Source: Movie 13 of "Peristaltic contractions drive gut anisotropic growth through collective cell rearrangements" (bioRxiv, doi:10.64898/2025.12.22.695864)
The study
The authors culture pieces of caecum, a pair of straight gut tubes branching from the main tract, from chicken embryos, alter their peristaltic contractions with drugs or optogenetics, and examine tissue growth and the behaviour of circular smooth muscle cells.

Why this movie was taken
It is the drug-treated counterpart of a DMSO control movie. A short fragment ("P2", from the proximal caecum) of an embryonic day 10 embryo is cultured with nifedipine (30 µM), an L-type calcium channel inhibitor used to arrest peristalsis. A scattered subset of cells was labelled by electroporation: GAP-Orange (red) shows cell shape and H2B-EGFP (green) shows nuclei. Smooth muscle cells were recognised by their spindle shape; some interstitial cells are labelled too. Single panel, side view of the fragment, imaged from below by fluorescence microscopy every 10 min; the printed clock runs from 0 to 12 h. The tube's long axis appears to run left to right (inferred from the frames). No scale bar.

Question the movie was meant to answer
With nifedipine present, do the labelled smooth muscle cells change position over time, and if so in which directions and how fast?

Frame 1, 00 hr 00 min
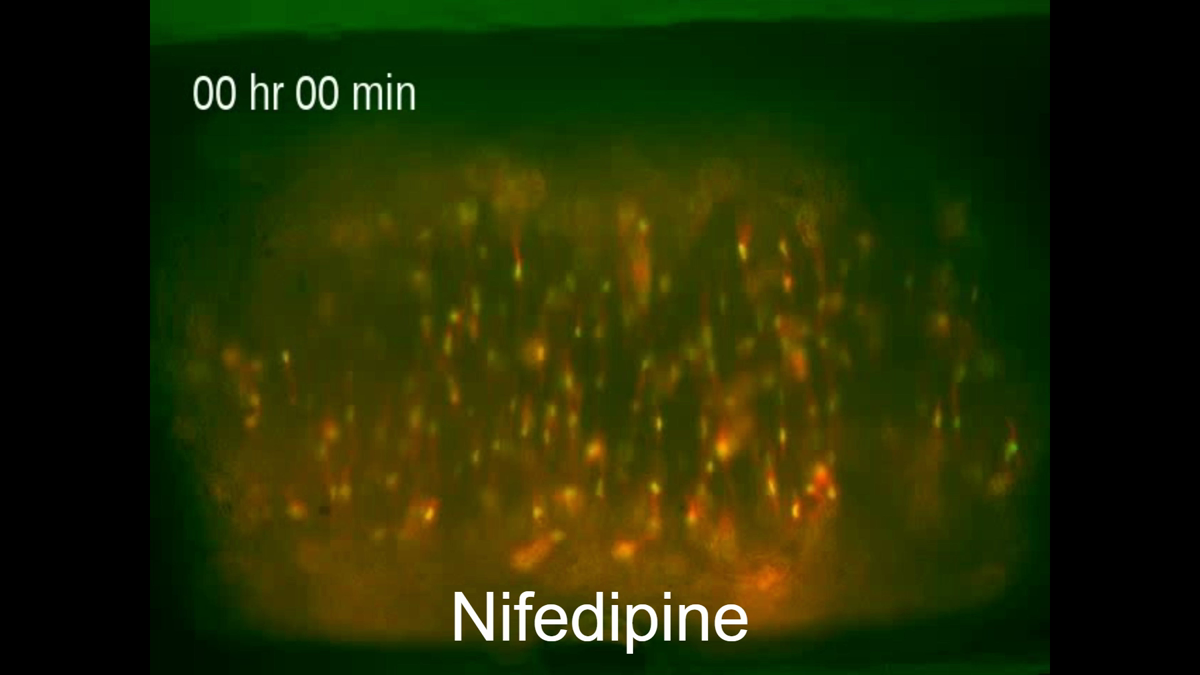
The caecal wall is a layered tube in which circular smooth muscle wraps around the inner mesenchyme and epithelium. In embryonic gut, these muscle cells contract spontaneously: calcium enters through L-type channels, activates myosin through calmodulin and myosin light-chain kinase, and spreads between coupled cells as a travelling ring of constriction. At E10 this activity is thought to be largely myogenic, with little need for enteric neurons. Nifedipine blocks that calcium entry, so it should silence peristalsis while leaving the cells alive and, in principle, able to crawl, divide or slide past one another. The experiment therefore asks whether muscle cells still rearrange without contraction, and whether any movement runs around the tube or along it.

At the start, the circular layer is already well aligned: many labelled cells are thin spindles, with GAP-Orange membrane processes extending from elongated H2B-EGFP nuclei across the tube's long axis, the circumferential direction. Because labelling is mosaic, unlabelled neighbours probably fill much of the space between them. Broader, rounder labelled bodies may be interstitial cells, clustered cells or cells out of focus in the curved wall. One frame cannot show whether contraction has stopped, but these scattered nuclei provide the starting positions for judging later movement.

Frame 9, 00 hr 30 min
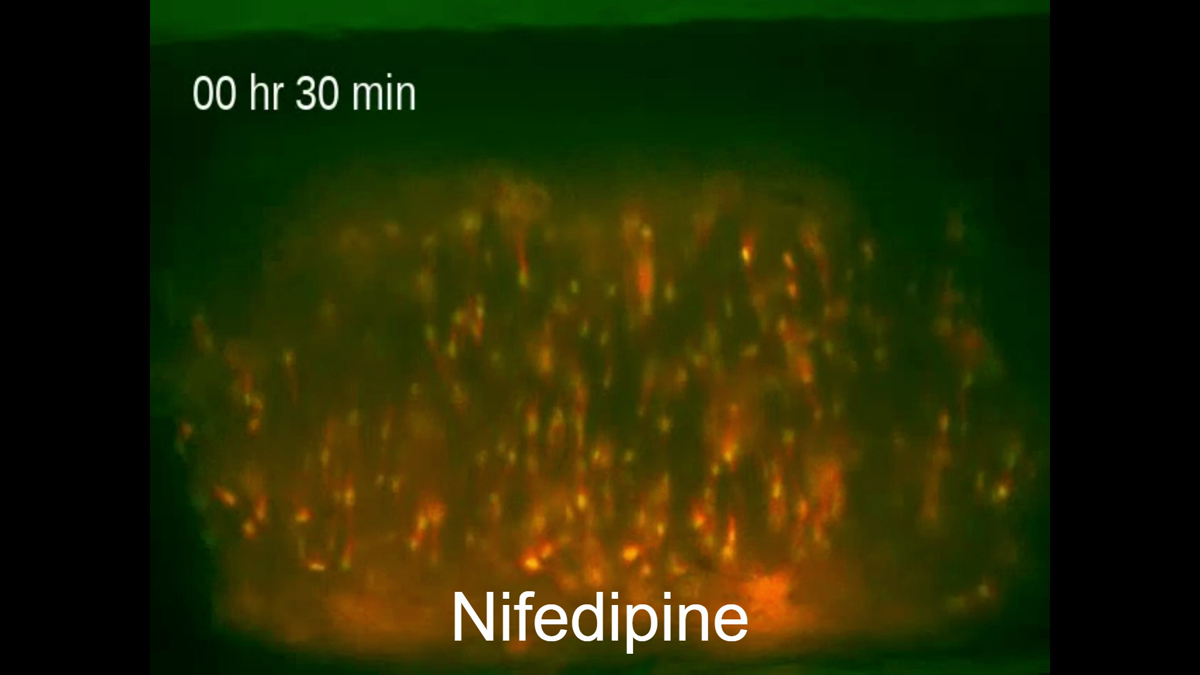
The muscle layer keeps its arrangement over this half hour. Neighbouring nuclei shift slightly in the same direction while largely keeping their spacing, and the spindles stay circumferential, so the wall is being carried as a sheet rather than its cells exchanging places. Most of the shift occurs in the first 10 min and little follows, as expected if the fragment is settling in its dish. Several blurred bodies low on the curved flank sharpen into compact nuclei and spindles at the same step, while some central cells blur. The fragment probably tilted or the focal plane changed, so these are not newly labelled cells. This supports the earlier suspicion that some broad bodies were simply out of focus.

From 10 to 30 min the pattern barely jitters, which fits nifedipine holding the muscle quiet. Sampling every 10 min could still miss brief contractions. Active crawling, if present, is too slow to separate from this common drift yet.

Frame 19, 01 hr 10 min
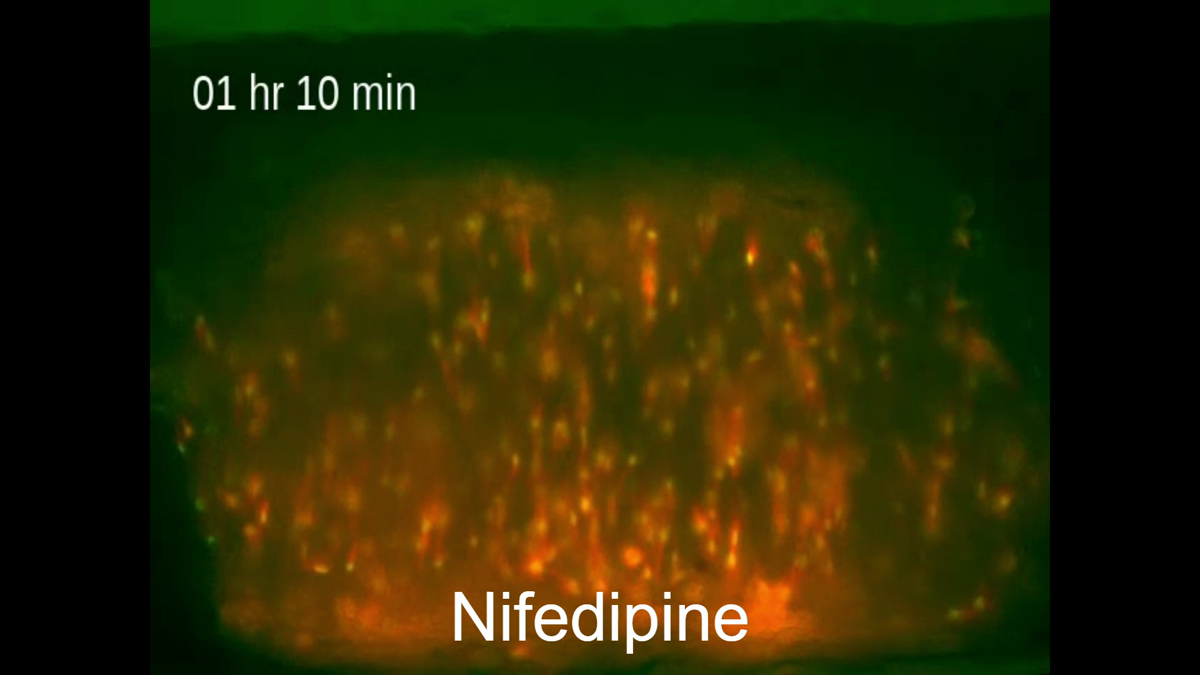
The circular muscle layer still moves as a connected sheet, with no neighbour exchange resolvable over these 40 min. Across much of the wall, H2B-EGFP nuclei drift slowly in a shared direction by only about half a nuclear length, and recognisable groups keep their order. The GAP-Orange spindles stay circumferential. A few cells at one cut end shift farther, probably because that edge is relaxing or curling rather than because they are crawling.

The sampled frames show no ring of constriction and no bunching of nuclei. This fits L-type channel block, with cell attachments and the existing matrix probably holding the resting muscle in place.

One bright body low on the flank becomes broader and rounder. Mitotic rounding is possible, but nearby bodies soften too while some central processes sharpen, so a small focus change is likelier. No daughter nuclei separate. Slow individual migration cannot yet be excluded.

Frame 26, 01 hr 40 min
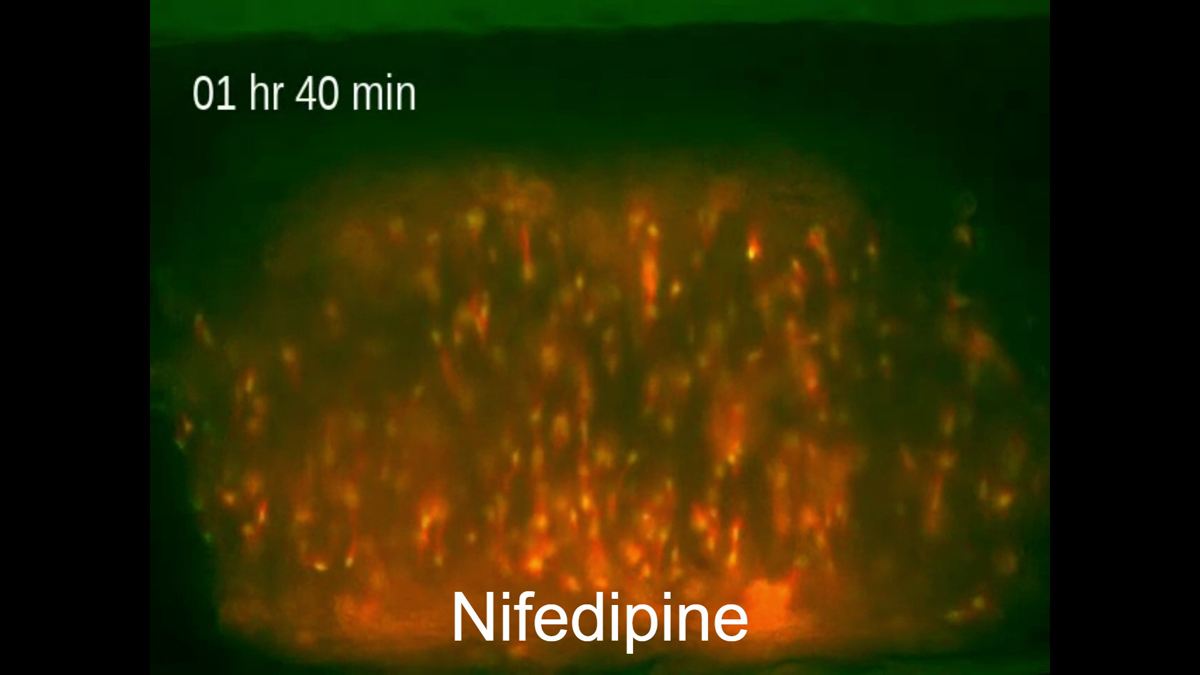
The circular muscle layer drifts slowly and has begun to spread around the tube. Over these 30 min most labelled nuclei move by only about a third of their length toward the far side, but those near the far shoulder go roughly twice as far as those on the near flank, separating the layer by about 1% along the circumference. Neighbouring nuclei keep their order and the GAP-Orange spindles keep their alignment. The far edge of the fragment moves outward too, so the wall is probably relaxing and widening, although a slow roll of the curved surface could mimic part of this. None of the sampled frames shows a constriction. Without calcium-driven contraction, little force may be available to slide cells past one another, but half an hour is also too short to reveal slow rearrangement, and the DMSO control is needed to attribute the behaviour to the drug.

The rounded cell low on the flank loses its sharp outline between 1 h 20 and 1 h 30 min without producing recognisable paired daughters. Small nuclei nearby become clearer around the same time, which further favours a focus or tilt change over division, though mitosis is not formally excluded.

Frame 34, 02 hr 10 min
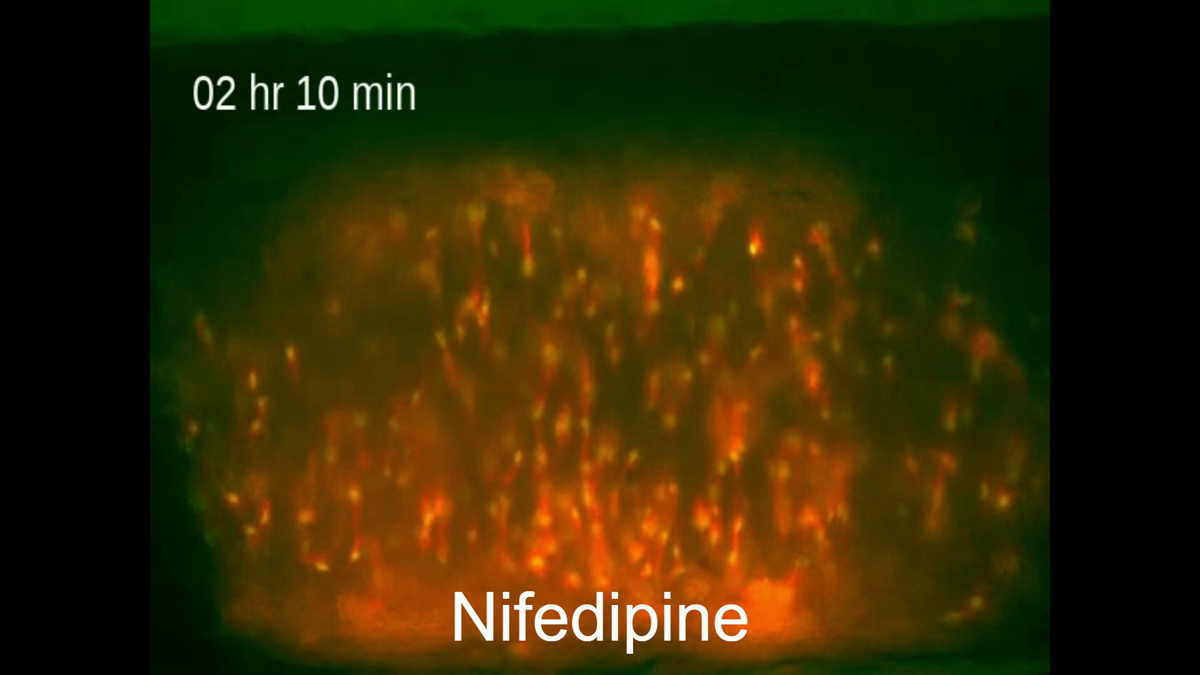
The circular muscle layer continues to spread slowly around the tube while its cells stay at rest with one another. In mid-wall, nuclei near the far shoulder move about twice as far toward the far side as those on the near flank, adding roughly another 1% of circumferential separation. All regions also share a small drift of about 0.1-0.2 nuclear length along the long axis, without measurable shortening or lengthening, so nothing here requires directed migration of individual cells. Nuclei at one cut end hardly join the circumferential movement, as if that free edge were twisting slightly relative to the middle. Loss of muscle tone would let the tube widen in this way; slow rolling of the fragment through focus is the main alternative, since some cells sharpen as those on the far shoulder blur.

One nucleus high on the wall becomes rounder and broader by 2 h to 2 h 10 min within its GAP-Orange outline, without losing brightness. Entry into mitosis would do this, but rounding alone does not establish it.

No constriction appears in the sampled frames, and central spindles keep their order and circumferential alignment.

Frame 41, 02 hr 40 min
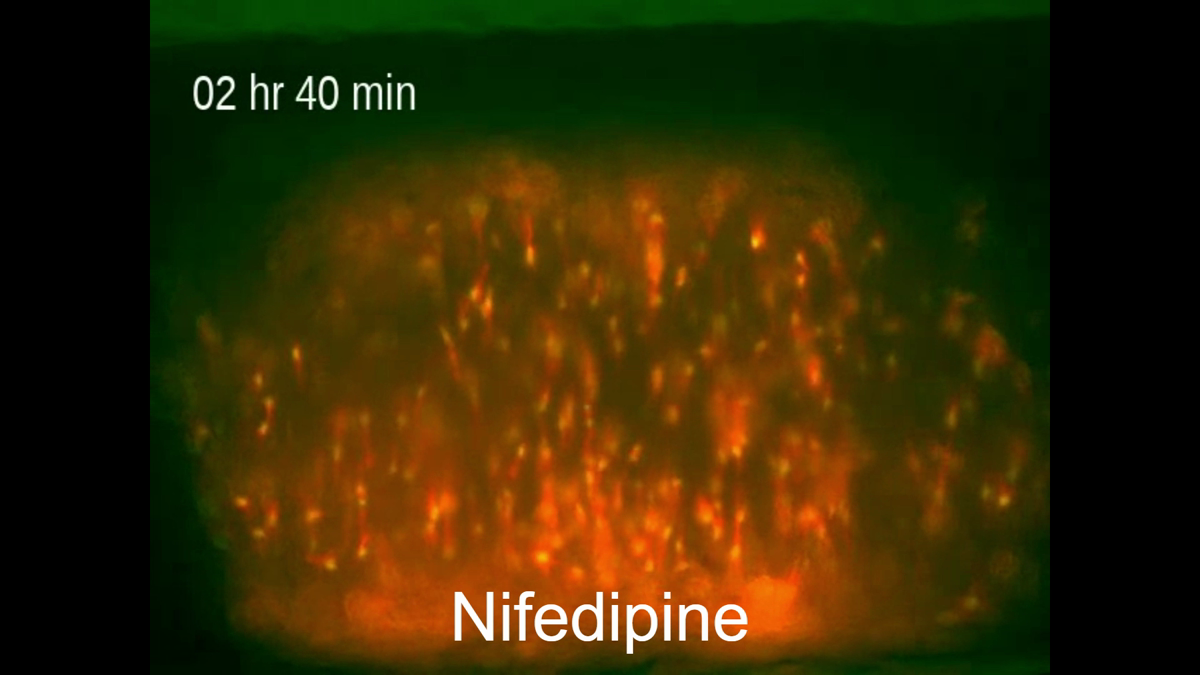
Labelled cells in the central wall divide, so nifedipine-treated tissue still cycles while the muscle is quiet. The cell high on the wall whose nucleus had rounded shows two H2B-EGFP spots at its opposite poles by 2 h 20 min, and these stay paired. A second cell lies along a GAP-Orange spindle: its nucleus shortens by 2 h 20 min, forms a bar across the cell's long axis at 2 h 30 min, and is two small spots at 2 h 40 min, the sequence of metaphase plate and anaphase. In both cells the chromosomes separate circumferentially, in line with the neighbouring spindles, so each division places its daughters farther around the tube rather than along it. The spindle-shaped cell is probably circular muscle, though shape alone identifies it.

Around them, nuclei keep their order and spindles stay circumferential, with a shared shift of about half a nuclear length, mainly toward the far side. Cells at one cut end move inward by about half a nuclear length, twice as far as those in the middle, so the wall begins to shorten slightly along its axis. They move as a group, supporting edge curling or relaxation over individual migration. No constriction or intercalation is resolvable.

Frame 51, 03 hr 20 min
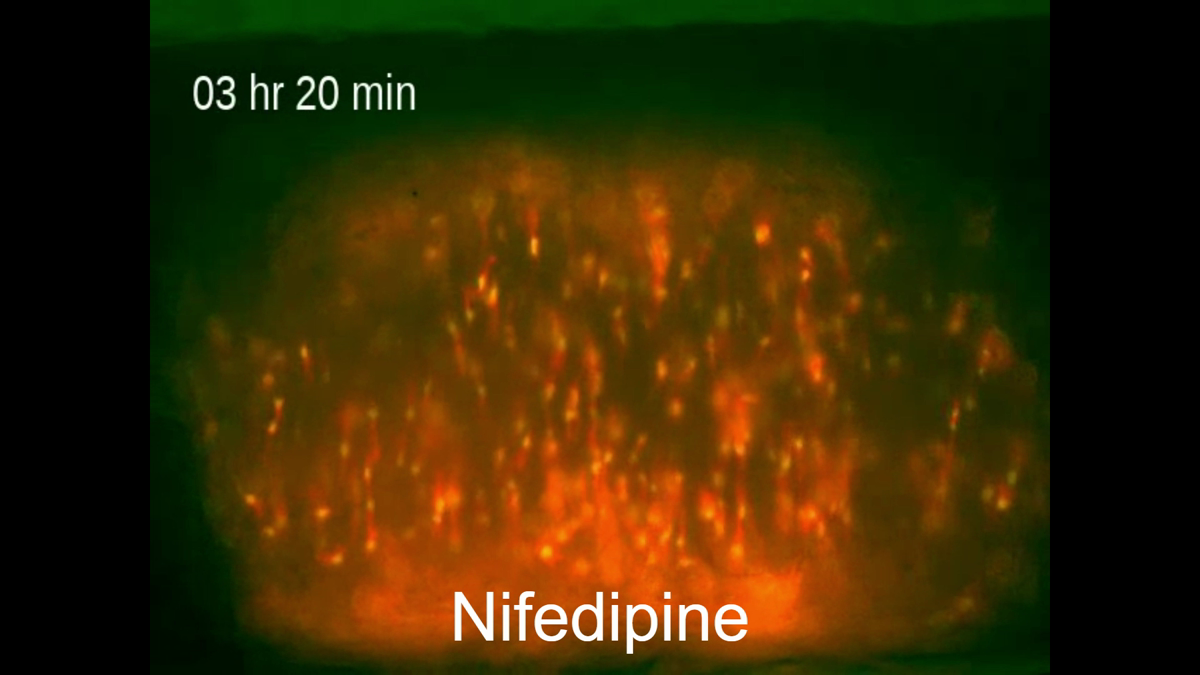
Cell division continues across the resting wall and again points around the tube. The two chromatin masses from the metaphase cell persist along the same GAP-Orange spindle, first as paired spots and then as fainter, elongated nuclei, which fits daughter chromatin decondensing after mitosis. Further single nuclei split into pairs: two in the central wall by 2 h 50 min, one toward each end of the wall by 3 h 10 min, and one near a cut end that forms a bar at 3 h 10 min and two spots at 3 h 20 min. In each pair the daughters lie mainly along the circumference, one of them obliquely. Some are slightly blurred, but rounding followed by two persistent nuclei favours division over refocusing. Nifedipine therefore has not stopped mitosis or obviously turned its axis.

Most of the wall creeps together by about two-thirds of a nuclear length toward the far side and along the tube, at roughly one nuclear length per hour. Nuclei at one cut end advance inward almost twice as far as those in mid-wall, while those at the opposite end move less, shortening the layer by nearly 1%; it also spreads around the tube by about as much. Slow relaxation would explain this shared deformation, and circumferential divisions would add cells in the direction of spreading. Apart from separating daughters, neighbours keep their order, and no constriction appears.

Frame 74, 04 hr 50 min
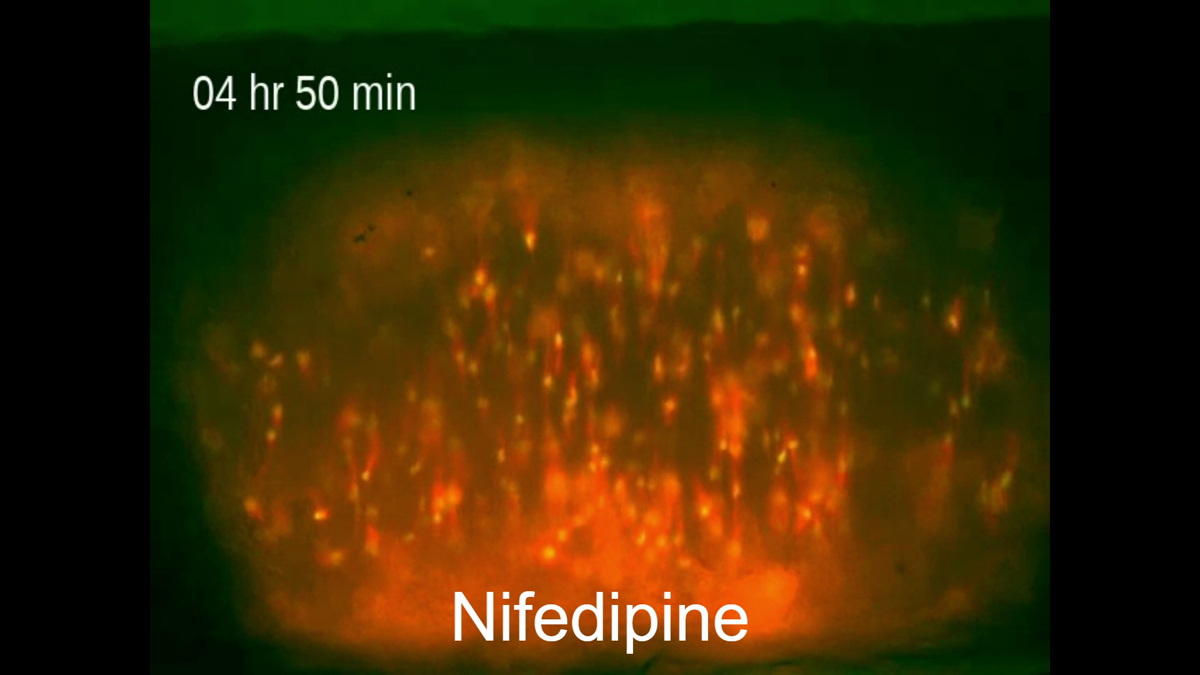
The muscle layer keeps shortening along the tube, but the axial drift has reversed. Over these 90 min most mid-wall nuclei move only about 0.2 nuclear length, now back toward the cut end that had led the earlier advance. Nuclei there nearly stop, while those at the opposite end move inward by about a quarter of a nuclear length. The layer therefore loses a little under 1% of its length and spreads by about the same amount around the circumference. The two ends also shift in opposite directions around the tube, the first toward the near side and the other toward the far side, which suggests gentle twist or tilt of the relaxing fragment.

Two more cells divide by 4 h: one in the lower central wall, whose nucleus forms a bar at 3 h 50 min and two compact spots 10 min later, and one near a cut end, whose rounded nucleus splits along the circumference. The central daughters remain visible as separate nuclei afterwards. Near the same end, the pair formed earlier moves apart along the circumference from about one to two nuclear lengths by 4 h 50 min. Division followed by separation thus carries new cells around the tube even without visible peristalsis.

Other nuclei and processes merely sharpen in place, probably through refocusing. Neighbours otherwise keep their order, spindles stay circumferential, and no constriction appears in the sampled frames.

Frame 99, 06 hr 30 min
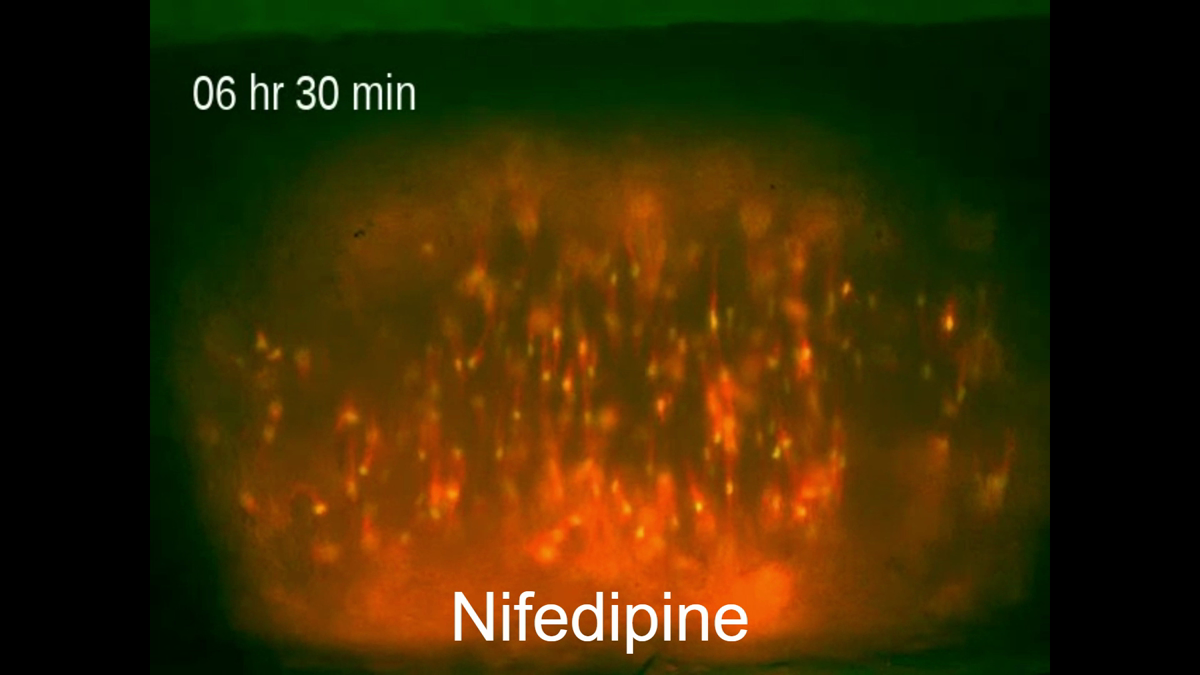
The circular muscle stays quiet while its layer goes on shortening slightly along the tube. Over 100 min, mid-wall H2B-EGFP nuclei creep about 0.3 nuclear length, toward the cut end that had advanced earlier and slightly toward the far side, with no ring of constriction in the sampled frames. Nuclei at the opposite end move inward a little farther, while those at the first end move least, so the layer loses about another 0.7% of its length. Circumferential spreading pauses. The curling of the first edge has therefore probably slowed, and slow axial relaxation is now led from the other end.

One mid-wall spindle gradually reveals a long GAP-Orange process pointing circumferentially, between about 5 h 20 and 6 h. Its nucleus sharpens too but barely changes place, while a bright cell on the far shoulder blurs, so slight rolling of the wall through focus is likelier than process outgrowth. In a nearby cluster, one nucleus gains slightly on its neighbours toward the far side. This could be local sliding, but the change is small and the cell is blurred, so it is not convincing intercalation.

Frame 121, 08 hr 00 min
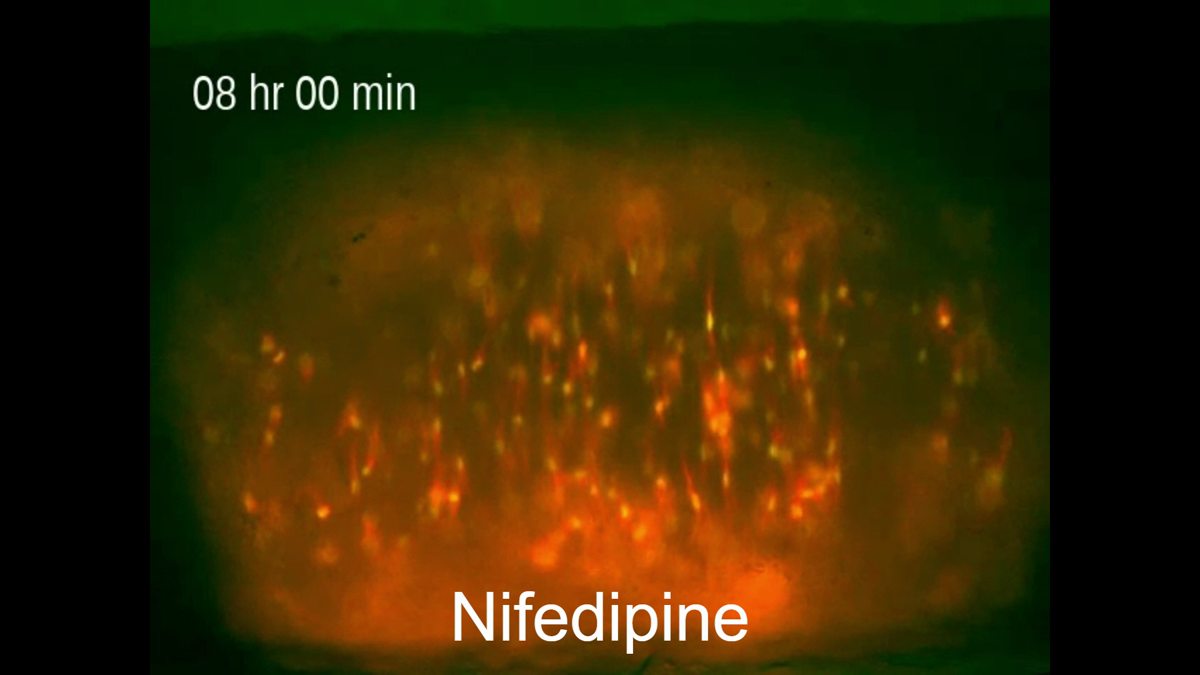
The muscle layer still shortens very slowly along the tube. Nuclei at both cut ends now move inward, by only about 0.1-0.2 nuclear length in 90 min, while those in mid-wall barely shift axially; the layer loses about 1% of its length. This continues the shortening under way since about 2 h 10 min, which by now totals 3-4%. Passive relaxation of the unloaded wall would produce this graded movement without any cell migrating, and slow tension that does not depend on L-type channels could add to it. The circumferential spacing hardly changes.

The spindles stay circumferential and neighbours keep their order, with no constriction in the sampled frames. One exception is a nucleus on the near flank, just beyond a dense cluster, which creeps toward that cluster by about two-thirds of a nuclear length while a sharp spindle farther up the wall stays almost level. This could be local sliding along the circumference, or the curved flank rolling slightly. A neighbouring GAP-Orange process becomes clearer as far-shoulder cells blur, so a change in tilt or focus remains likely. Sustained intercalation is still not evident.

